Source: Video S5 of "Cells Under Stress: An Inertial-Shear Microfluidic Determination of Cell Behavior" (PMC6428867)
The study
The authors send suspended human cells (HL60 leukemia, SW480 colorectal cancer) through a microfluidic extensional-flow device and measure their shape at different flow rates and medium viscosities.

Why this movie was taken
To show SW480 cells treated with latrunculin A (1 µM, 2 h, kept present during measurement), a drug that inhibits actin polymerization, in the shear-dominant regime: 20 µL/min, 33 cP (PBS with 0.5% methylcellulose). Single-panel, unstained brightfield high-speed video of the PDMS cross-flow junction; dark lines are the channel walls. Channels are 35 µm wide and 25 µm high at the junction, whose center contains the stagnation point. 10× objective with extra 1.5× magnification. The paper gives 7500–260,000 frames per second overall, not the rate for this movie; no clock or scale bar is printed.

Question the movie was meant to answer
What happens to the shape of each cell, if anything, as it travels through the junction and out of it?

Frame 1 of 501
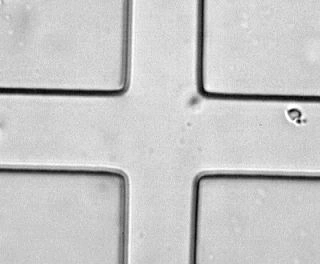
The system is a suspended SW480 colorectal cancer cell, rounded up and without adhesions, carried through a cross-shaped junction. Its resistance to deformation normally comes from several parts: the actin cortex under the membrane sets surface tension and much of the elasticity, the cytoplasm flows viscously, and the nucleus, usually stiffer, fills much of the interior, with microtubules and intermediate filaments around it. Latrunculin A sequesters actin monomers, so filaments that turn over are not replaced and the cortex thins or breaks up. Two opposing streams meet at the stagnation point and leave through the other two arms, compressing a cell along one axis and stretching it along the other. In this viscous medium, shear rather than inertia supplies most of the stress, and the test is how far a cell with weakened actin elongates, and whether it recovers on the way out.

No intact cell is in the junction yet, so there is no deformation to read. The compact body with small beads in one side arm spans roughly 9 µm, judged against the 35 µm channel, small for an SW480 cell; it is probably a fragment or blebbed remnant. The blurred body at one corner lies out of focus, and a single frame cannot show whether either is moving or stuck.

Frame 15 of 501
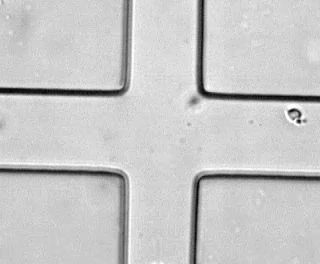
A single SW480 cell crosses the junction and swaps its long axis from the inlet to the outlet direction. In the inlet it is already bullet-shaped, about 16 by 13 µm, with a blunt rear and a pointed front. The faster midstream flow probably draws out a surface whose actin cortex is weakened. The cell slows near the stagnation point, where opposing flow compresses it along its direction of travel; the tip is flattened back and the outline becomes nearly round. It then accelerates into the outlet, lengthening to roughly 17 by 11 µm with a pointed trailing end. A faint, broken tail about 8-10 µm long follows that trailing pole in the outlet, probably surface membrane drawn out at the point of greatest pull. The quick reversal shows the shape following local stress, while the modest elongation of the body suggests that the nucleus and remaining cytoskeleton still resist, or that transit was too brief.

The cell leaves still elongated, so no recovery is visible, and without an untreated cell here, latrunculin's contribution remains inferred. The small fragment in the side arm stays put in moving fluid, so it is stuck.

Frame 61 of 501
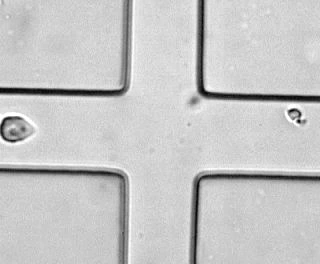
A second SW480 cell is now coming down an inlet arm, already in the shape the first cell had: blunt rear, tapered front aimed at the junction, about 15 by 12 µm. Two cells sharing this form makes an odd individual cell shape less likely and flow-driven deformation more likely. The cell rides near the channel midline, where fast central fluid and slower fluid near the walls would load both flanks similarly, fitting its nearly symmetric taper. Dark granular structures sit inside the cell body, but the nuclear edge cannot be resolved, so the share of resistance borne by the nucleus is unknown. Latrunculin probably makes the surface easier to draw out.

Before it arrived, a pale cluster of granules, probably the remnant of a broken cell, showed what the junction does to material with little structure. It enters about 9 by 4.5 µm along the inlet, becomes compact at roughly 6 µm as it slows, and is then drawn into a strand about 17 by 3 µm along the outlet. It passes through the compact form without swinging round, and lengthening begins while it is still slow, so this is real stretching and goes far beyond that of the first cell. The new cell has not yet met the extensional flow.

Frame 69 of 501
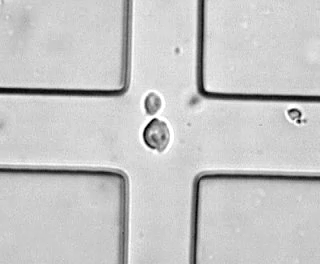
The SW480 cell meets the opposing stream and its long axis turns over, as the first cell's did, but it has a companion: a smaller body, about 9 µm across, that was just behind it. Both slow sharply from their steady inlet speed. The cell's pointed front blunts and rounds as flow compresses it along its path, then the cell lengthens along the outlet axis to about 16 by 13 µm. The companion swings round to the outlet side and stretches to about 11 by 8 µm.

Their centres move closer during compression and then spread from roughly 10.5 to 14 µm, so the flow is pulling the pair apart. The larger cell's end tapers toward the companion, which could mean adhesion or a thin tether, though extension alone could form that point. The companion may be a small cell, a fragment or a detached bleb. The cell's opposite pole is notched, perhaps a local bulge where latrunculin has weakened the cortex. Neither body has left, so recovery is untested.

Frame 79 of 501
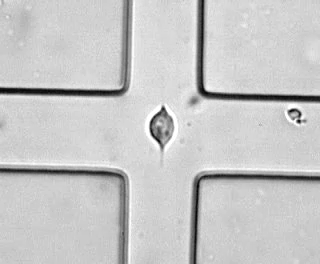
The SW480 cell is held near the stagnation point, so stretching acts on it far longer than on the first cell, and its poles now yield much more than its middle. Both ends sharpen early. Then the formerly notched pole draws out a thin thread that keeps lengthening to roughly 9 µm, while the body becomes a spindle about 20 by 12 µm including its conical tips. This is probably a membrane tether, pulled where latrunculin has weakened the cortex and its hold on the membrane; in kidney cells, latrunculin A nearly halves the force needed to separate membrane from cytoskeleton (PMC3579816). An external sticky strand is less likely, since the thread continues from the cone. The granular interior keeps its layout and the middle narrows only slightly, consistent with the nucleus and remaining cytoskeleton resisting.

The companion accelerates away, and the facing pole keeps sharpening afterward. A very faint, broken line of dots runs from that pole along the companion's path, so a second thin tether may have been drawn out between them, though it is near the limit of detection. The cell drifts slowly toward the companion's outlet, trailing its thread; recovery remains untested.

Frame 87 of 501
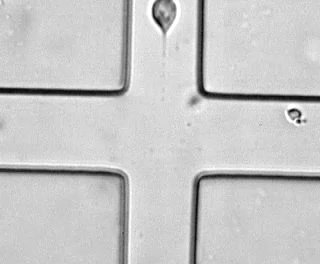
The SW480 cell escapes the stagnation point and its trailing thread stretches and breaks up, while the body barely changes. As the cell accelerates into the outlet, the thread's far end first stays almost in place, held by flow toward the opposite outlet. The thread lengthens from about 9 to 14 µm before its tip begins to follow, and it is already uneven. By roughly 20 µm gaps appear, and by now only the nearest 10-12 µm looks continuous, followed by a row of faint dots ending about 29 µm behind the cone. Breakup therefore goes on while the thread is still being pulled. This fits a membrane tube pearling or fragmenting. In other cells, actin disruption makes thin membrane tubes bead this way, so latrunculin probably contributes.

A fainter beaded strand also runs ahead of the leading pole, and one bead in it moves from about 4 to 10 µm ahead of the cell. This supports a second drawn-out tether on the side from which the companion left, although no connection to that body is shown.

The body stays about 20 by 12 µm with its granules in place, suggesting the interior resists while the surface yields. The leaving cell keeps its conical rear, so no rounding is seen; the outlet flow may still be loading it.

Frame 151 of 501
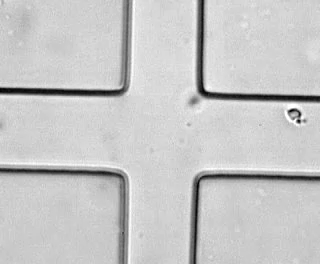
The SW480 cell has been carried out of view with its conical rear still drawn out, and the dots left from its thread follow it out of the same outlet over the next few frames. Fragments of membrane tube would be swept away like this. No other intact cell is seen in the junction during this interval, so there is no new deformation or recovery to read. Whether the cell rounds up farther downstream, as its remaining elastic structures relax, cannot be known from here.

Two small bodies, vesicles, blebs or debris, cross one after the other. The first, about 3.5 by 2.5 µm along the inlet, becomes compact as it slows and is then stretched to roughly 4.6 by 2.2 µm down the opposite outlet, lengthening while still slow, so it is soft. The second, about 2.8 µm across, travels nearer a wall and stays almost round throughout. Path, size and stiffness could each explain the difference. The stuck fragment keeps its outline and attached beads, so the flow neither detaches nor visibly reshapes it. Being fixed near a wall, it says little about the mechanics of suspended cells.

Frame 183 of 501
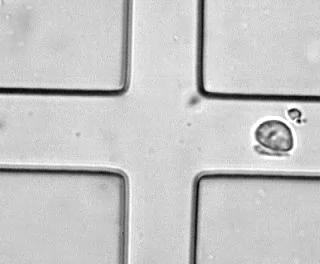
A third SW480 cell has entered the inlet, with its blunter end trailing and a broader, rounder front toward the junction than the earlier cells had. It measures about 18 by 15 µm and is lopsided, its rear drawn into a corner on one flank. Because its centre lies near the midline, a strongly off-centre path is an unlikely cause. Tilt, an uneven interior or cortex, or disturbed flow around its neighbours could each break the symmetry, so flow need not set the whole inlet shape, as the first two cells suggested.

A thin curved strip, about 17 by 4 µm, lies along the same flank as the corner. It could be a flattened bleb, a sheared cell fragment or debris; latrunculin-weakened membrane attachment would favour a bleb, but no connection is resolved. The stuck fragment on the other side holds its place as the cell passes close by.

Granules show inside, but no clear nuclear edge. The cell has not yet reached the extensional flow, so its stretching is untested.

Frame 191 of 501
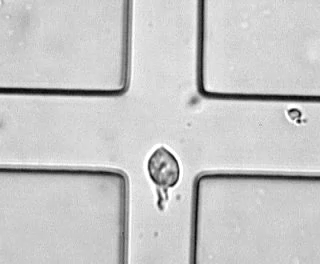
The third SW480 cell is compressed, then stretched along the outlet. It slows sharply at the junction, becomes nearly round, and accelerates away about 20 by 15 µm, its trailing pole newly pointed. Its granules keep nearly the same orientation, so the long axis changes mainly by deformation, not by the cell turning. Its brief stay near the stagnation point may explain why no long thread forms, unlike the second cell, although the first cell drew out a faint tail in an equally short passage, so cells also differ.

The strip beside the cell now looks attached. One end becomes bead-like, then both ends fold toward the outlet while its middle stays against the leading side, leaving two strands reaching about 11 µm ahead. This weakens my loose-debris reading and fits collapsed bleb membrane or a stuck fragment, perhaps favoured by latrunculin weakening membrane-cortex attachment; membrane continuity is unresolved.

The corner persists beside the strands as the flow changes direction, favouring an uneven cortex or interior over inlet flow alone. The cell has not left, so recovery remains untested.

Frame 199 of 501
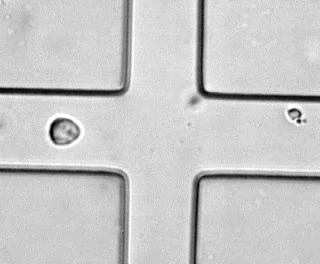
The third SW480 cell leaves still drawn out, its trailing pole sharply pointed over about 45-50 µm of outlet travel. Its speed rises from roughly 11 to 14 µm per frame and then nearly levels, so lengthwise stretching is fading, yet the rear does not round. Either elastic recovery, slowed by the viscous cytoplasm and medium and probably weakened by loss of actin, takes longer than these few frames, or outlet shear keeps loading the cell.

The folded strands stay at the leading side at about the same length until that end leaves view, moving with the body; this strengthens attachment but not the choice between bleb membrane and a stuck fragment.

A fourth cell arrives by the inlet arm without the stuck fragment, about 15 by 13 µm, blunt behind and nearly symmetrically tapered in front. This restores support for a flow-set bullet shape, with cell differences explaining the third's lopsidedness. It has not yet reached the extensional flow.

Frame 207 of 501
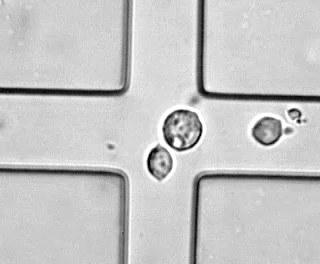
Two SW480 cells from opposite inlets meet at the junction and respond differently. The fourth cell slows along its inlet direction, widens across it, and by now is a lemon-shaped body about 17 by 12 µm with both poles sharpened, accelerating into one outlet. Its dark granules keep their layout, so again the surface poles yield more visibly than the interior, as expected if latrunculin has thinned the cortex.

The fifth cell, much larger, only goes from about 21 by 18 µm in the inlet to nearly round (about 19 by 20 µm). It has just slowed and is edging toward the opposite outlet, so its stretching has only begun and its stiffness cannot yet be compared. Its bright inclusion, possibly a vacuole, stays on the same flank, arguing against tumbling. The two cells come within about 20 µm centre to centre with no resolved connection, though each probably disturbs the other's flow.

A sixth cell, about 14 µm and angular at the rear, follows with a small body close behind it, perhaps a bleb or debris.

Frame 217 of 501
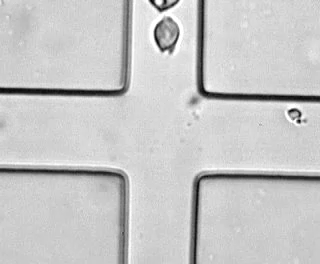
The fifth and sixth SW480 cells are pressed together by the compressive flow, then strung out in single file down one outlet. Their facing surfaces flatten where they nearly touch. The sixth cell swings in behind the fifth, and the gap between them opens from almost nothing to about 3 µm as both accelerate, so extension separates them and there is no sign of firm adhesion.

The fifth cell elongates to about 23 by 18 µm and sharpens at its rear, while its inclusion and granules keep their layout, again fitting a surface that yields more than the interior. The sixth reaches about 16 by 12 µm. Its small rear body follows it round the turn, folds against its flank and is drawn into a second trailing point, so it is probably an attached bleb or fragment rather than loose debris.

The fourth cell left the other way still lemon-shaped, with a faint, short tip behind. None of these cells rounds up in view. Neighbours and unequal exposure to the flow prevent a stiffness comparison.

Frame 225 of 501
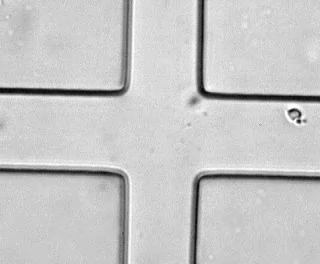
The sixth SW480 cell is carried out with its two trailing points intact, so the shape it gained at the junction outlasts the strongest stretching. No intact cell follows, and recovery remains untested; relaxation is probably slower than the few frames a cell spends in view, or outlet shear still loads it.

Two bodies about 2 µm across, probably vesicles or debris, show what the flow itself is doing. They reach the inlet corner as a touching pair, line up along the outlet the fifth and sixth cells took, and are parted from about 3 to 5.5 µm between centres. Their path hugs the corner, far from the stagnation point, so they hardly slow, moving at about 10-11 µm per frame. The gap grows fastest near the corner and more slowly farther along, which supports the idea that lengthwise stretching fades within the outlet. If they were stuck together, the bond was too weak to hold; accelerating fluid alone would part unlinked bodies. Whether a cell shed them is unknown.

The stuck fragment is unchanged.

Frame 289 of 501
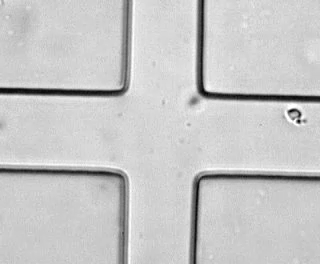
No intact SW480 cell is seen in the junction during this interval. The clearest deformation is in a much smaller body, probably a cell fragment or detached bleb. It travels down the inlet about 6 by 5 µm, becomes compact as it slows, then lengthens along the outlet axis while it lingers near the stagnation point. It leaves as a spindle of roughly 9 by 3.5 µm, which it still is when it passes out of view. Its axis changes by passing through a near-round form rather than by swinging round, and most of the lengthening occurs while it moves slowly, so this is deformation.

The body ends proportionally longer than the whole cells did, even though surface tension usually resists more strongly in a smaller object. A fragment lacking a nucleus and most of its cytoskeleton, with latrunculin-weakened cortex, could behave this way, which would indirectly support the interior resisting in whole cells.

Another body, about 3.5 µm, stretched to roughly 5 by 2.4 µm earlier, while one just under 3 µm stayed nearly round in the outlet. Bodies this small are probably vesicles, fragments or debris of differing stiffness. The stuck fragment is unchanged, and recovery remains untested.

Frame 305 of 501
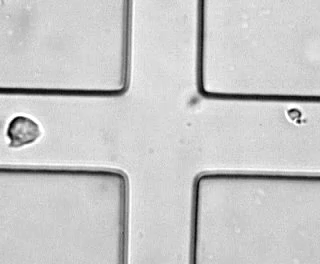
A seventh SW480 cell is now in the inlet arm opposite the stuck fragment, and it is already deformed before any stretching at the junction. It has come in within the last three frames, about 15 by 14 µm, with its front tapering to a blunt tip and a broad rear. One rear flank is drawn into a small point, about 2-3 µm long, set off by a notch.

The cell rides close to the midline and has no neighbour in view, so neither an off-centre path nor another cell easily explains the point. Fluid nearer the walls lags behind the cell and drags its flanks rearward, so a locally weak patch of cortex or a small bleb would collect there. Latrunculin probably favours this, but an attached fragment could look the same. With the third and sixth cells, this supports a flow-set overall taper modified by each cell's own weak spots.

The cell has not met the opposing stream, so whether the point becomes a thread is untested.

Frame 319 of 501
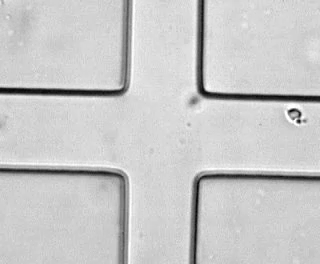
The seventh SW480 cell's small point is drawn into a tapered cone rather than a thin thread. The cell slows from about 12 to 4 µm per frame at the junction, where compression removes its inlet taper. The point swings from the rear flank toward the outlet and becomes the leading tip, growing from 2-3 µm to roughly 8 µm. Total length reaches about 21 µm while the body narrows to about 12-13 µm.

The opposite pole is still rounded when this cone is already clear, and sharpens only as the cell accelerates away. That order fits a locally weak cortex or bleb yielding first, probably favoured by latrunculin, though an attached fragment remains possible. The granules show no obvious tumbling, but slight turning cannot be excluded.

Its stay near the stagnation point is brief, as in the third cell, and no thread is seen at either pole. Prolonged pulling therefore seems needed for a long thread, while the first cell's faint tail shows that a short one can form quickly. The cell exits with its rear sharply pointed, its leading cone already out of view, so recovery remains untested.

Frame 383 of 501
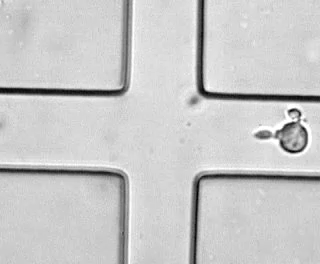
An eighth SW480 cell has arrived in the inlet arm beside the stuck fragment, already carrying the largest inlet appendage so far, so much of its shape precedes the extensional flow. A narrow, beaded neck joins its roughly 14 by 15 µm body to a spindle of about 10 by 4 µm ahead of it. Fast midstream fluid probably pulls this slender part forward while the larger body, which also feels slower fluid near the walls, lags. The body stays nearly round rather than bullet-shaped, so the weak spot yields before the rest.

A bleb drawn out by flow is likely, though an adhering fragment remains possible. Latrunculin often suppresses active blebbing by reducing actomyosin pressure, so my earlier suggestions that it favours blebs apply better to passive drawing-out of weakly held membrane.

The cell's edge nearly touches the stuck fragment, but adhesion is not shown. Only tiny bodies passed beforehand; recovery remains untested.

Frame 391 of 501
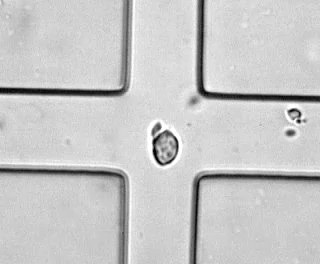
The eighth SW480 cell and its appendage are compressed along the inlet, then stretched along the outlet, with the appendage changing first and proportionally more. As the cell slows from about 12 to 3 µm per frame, the front reaches slower fluid first and the body closes up behind it, shortening the neck. The spindle becomes blunt, passes through a nearly round form, and flattens across the cell's front at about 4 by 7 µm. Passing through roundness points to deformation rather than simple turning. This fits a soft bleb or fragment with little internal skeleton, probably weakened further by latrunculin, but does not show which.

The body then lengthens to about 17 by 12 µm with both poles sharpening. It moves toward one outlet while the appendage lags beside its trailing pole; their connection is no longer resolved. The cell left the stuck fragment without tethering to it or displacing it, arguing against firm adhesion. Recovery remains untested.

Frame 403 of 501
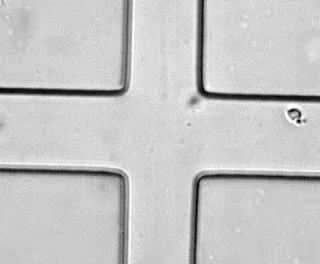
The eighth SW480 cell leaves with its appendage still attached, supporting real attachment over mere proximity. As the pair accelerates from about 4 to 12 µm per frame, the appendage swings behind the trailing pole and lengthens from roughly 7 to 10 µm, a spindle again, while the body stays near 18 by 13 µm with its granules in place. This regained spindle reflects renewed stretching of a soft bleb or fragment rather than elastic recovery. The body still tapers as it exits, so recovery remains untested.

A faint, hooked strand about 25-30 µm long drifts in from the other inlet and turns into the outlet opposite the cell's. A thin line then spans the stagnation point from it toward a tiny body in the cell's outlet. That body slows from about 9 to 6 µm per frame where free bodies speed up, so it is probably held back by the line, while the hook is pulled straight. This looks like a flexible tether under tension, perhaps membrane, DNA or mucus from a broken cell; no link to the eighth cell is shown.

A small body, about 5 by 4 µm, rounds the corner into the same outlet as the hook, turning and deforming to about 6 by 3 µm along the flow.

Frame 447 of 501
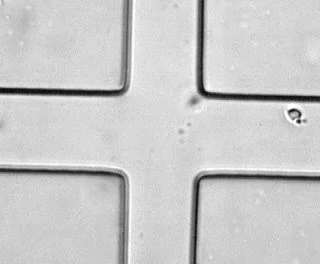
The faint strand is pulled out of one outlet, back across the junction and into the other, so tension along it overcomes the local outflow. Drawn nearly straight and about 45 µm long in its clearest stretch, it slides through the stagnation region toward the outlet the eighth cell took, speeds up from about 6 to 10 µm per frame, and is gone by about frame 413. Free fluid in the first outlet runs the other way, so its far part must be carried by flow in the second outlet, as expected of a flexible tether that once spanned both. Its identity is unknown: membrane, or DNA or mucus from a broken cell, are possible, and it came from the inlet opposite the eighth cell's, so that cell need not have produced it.

No intact SW480 cell reaches the junction, so whole-cell deformation and recovery remain untested here. Bodies of about 1-3 µm pass, probably vesicles, fragments or debris. One is elongated along the inlet, about 3.5 by 2.3 µm, then becomes nearly round as it slows near the stagnation point, where it is now. This repeats the passage of larger bodies through a round form between compression and stretching. The stuck fragment is unchanged.

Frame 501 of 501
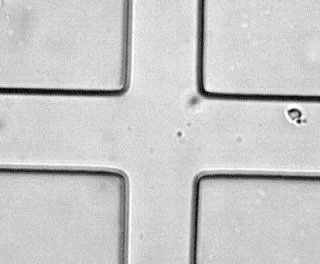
The movie ends without another intact SW480 cell in the junction, but the small body seen near the stagnation point answers the last note's question. It lingers there, is drawn to the midline and lengthens modestly along the outlet axis, to about 3.6 by 2.4 µm, while moving only 1-2 µm per frame. It then leaves by one outlet at up to 5 µm per frame, still slightly elongated. Its roundness was therefore a passing state between compression and stretching, and it is a soft body such as a vesicle or fragment rather than rigid debris, although its size is near the resolution limit. Motion blur is a poor explanation for such shapes: a later body crosses the inlet at about 12 µm per frame looking round, and starts to lengthen only as it slows at the junction.

Across the movie, cells were compressed along the inlet, stretched along the outlet, and left still tapered, their surfaces and appendages yielding more than their interiors. Weakened actin probably contributes, but without untreated cells in this movie its effect is not isolated, and recovery was never seen.

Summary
Suspended SW480 cells resist flow with their actin cortex, viscous cytoplasm, nucleus and remaining cytoskeleton. If this is the latrunculin movie, the cortex is weakened. Most of the eight cells arrive already tapered toward the junction, probably because midstream fluid outruns fluid near the walls. Opposing streams then compress each cell along the inlet and stretch it along the outlet, usually within about ten frames.

The first cell crosses by frame 15, trailing a faint tail. The second lingers near the stagnation point (frames 69-79), becomes a spindle and draws out a thread that is breaking up by frame 87. The third leaves around frame 195 with folded strands. The fourth, fifth and sixth interact at frames 207-225 without visible adhesion. The seventh (305-319) extends a small point into a cone, and the eighth (383-403) carries an appendage that reshapes with each flow. Granules largely keep their layout while poles sharpen, suggesting that surfaces yield more than interiors. Between cells, small bodies and a loose granular cluster are stretched too, and a faint free strand is pulled across the junction (391-412).

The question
Cells clearly change shape: a bullet-like or lopsided inlet form becomes nearly round at the junction, then elongates along the outlet with pointed poles, typically 16-23 µm by 11-18 µm. Frames 1-15, 183-199 and 383-403 show this sequence; frame 207 catches the lemon-shaped fourth cell beside the rounder fifth. Cells without large appendages leave about 1.25 to 1.7 times longer than wide. The extent varies with cell size, surface irregularities and time near the stagnation point.

A companion movie, probably of untreated SW480 cells in the same junction, gives a partial control. Most of those cells enter nearly round, leave about 1.2-1.3 times longer than wide, and show no threads, even when held near the stagnation point. This fits weakened actin allowing more deformation; latrunculin B also softens other suspended cells in shear flow (PMC9576269). But the cells are few, and those untreated cells move about a quarter less far per frame, so flow or frame rate may differ. What happens after exit is not answered: cells leave view still tapered, so neither recovery nor permanent deformation is shown.

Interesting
1. The second cell's trailing thread was already breaking into dots at about 20 µm and reached about 29 µm (frames 79-87), with a fainter beaded strand ahead. It could be a membrane tube pearling after losing cortical support. I am moderately confident in a membrane tube, less in drug dependence. A membrane dye, an actin label and untreated cells held equally long at the stagnation point would test both.

2. Points and appendages on the third, sixth, seventh and eighth cells deformed proportionally more than the bodies. They may be blebs or patches with weak membrane-cortex attachment. I am confident of their deformation, but not of their identity. Membrane, actin and ezrin labels, imaged before entry, would separate blebs from stuck fragments.

3. Granule layouts persisted while poles sharpened, and a small body lacking visible structure stretched further than whole cells (256-274), suggesting a resistant interior: the nucleus, or intermediate filaments, which limit softening after actin loss in fibroblasts (PMC9576269). My confidence is low to moderate, because no nuclear edge was resolved. Nuclear dye, lamin A/C or intermediate-filament depletion, and enucleated cells would test it.

4. The free strand moved against the outflow of one outlet while a tiny body in the other slowed (frames 396-412), so a tether probably linked the two. I am confident of the motion, not of the link or the material; DNA and membrane dyes would tell.

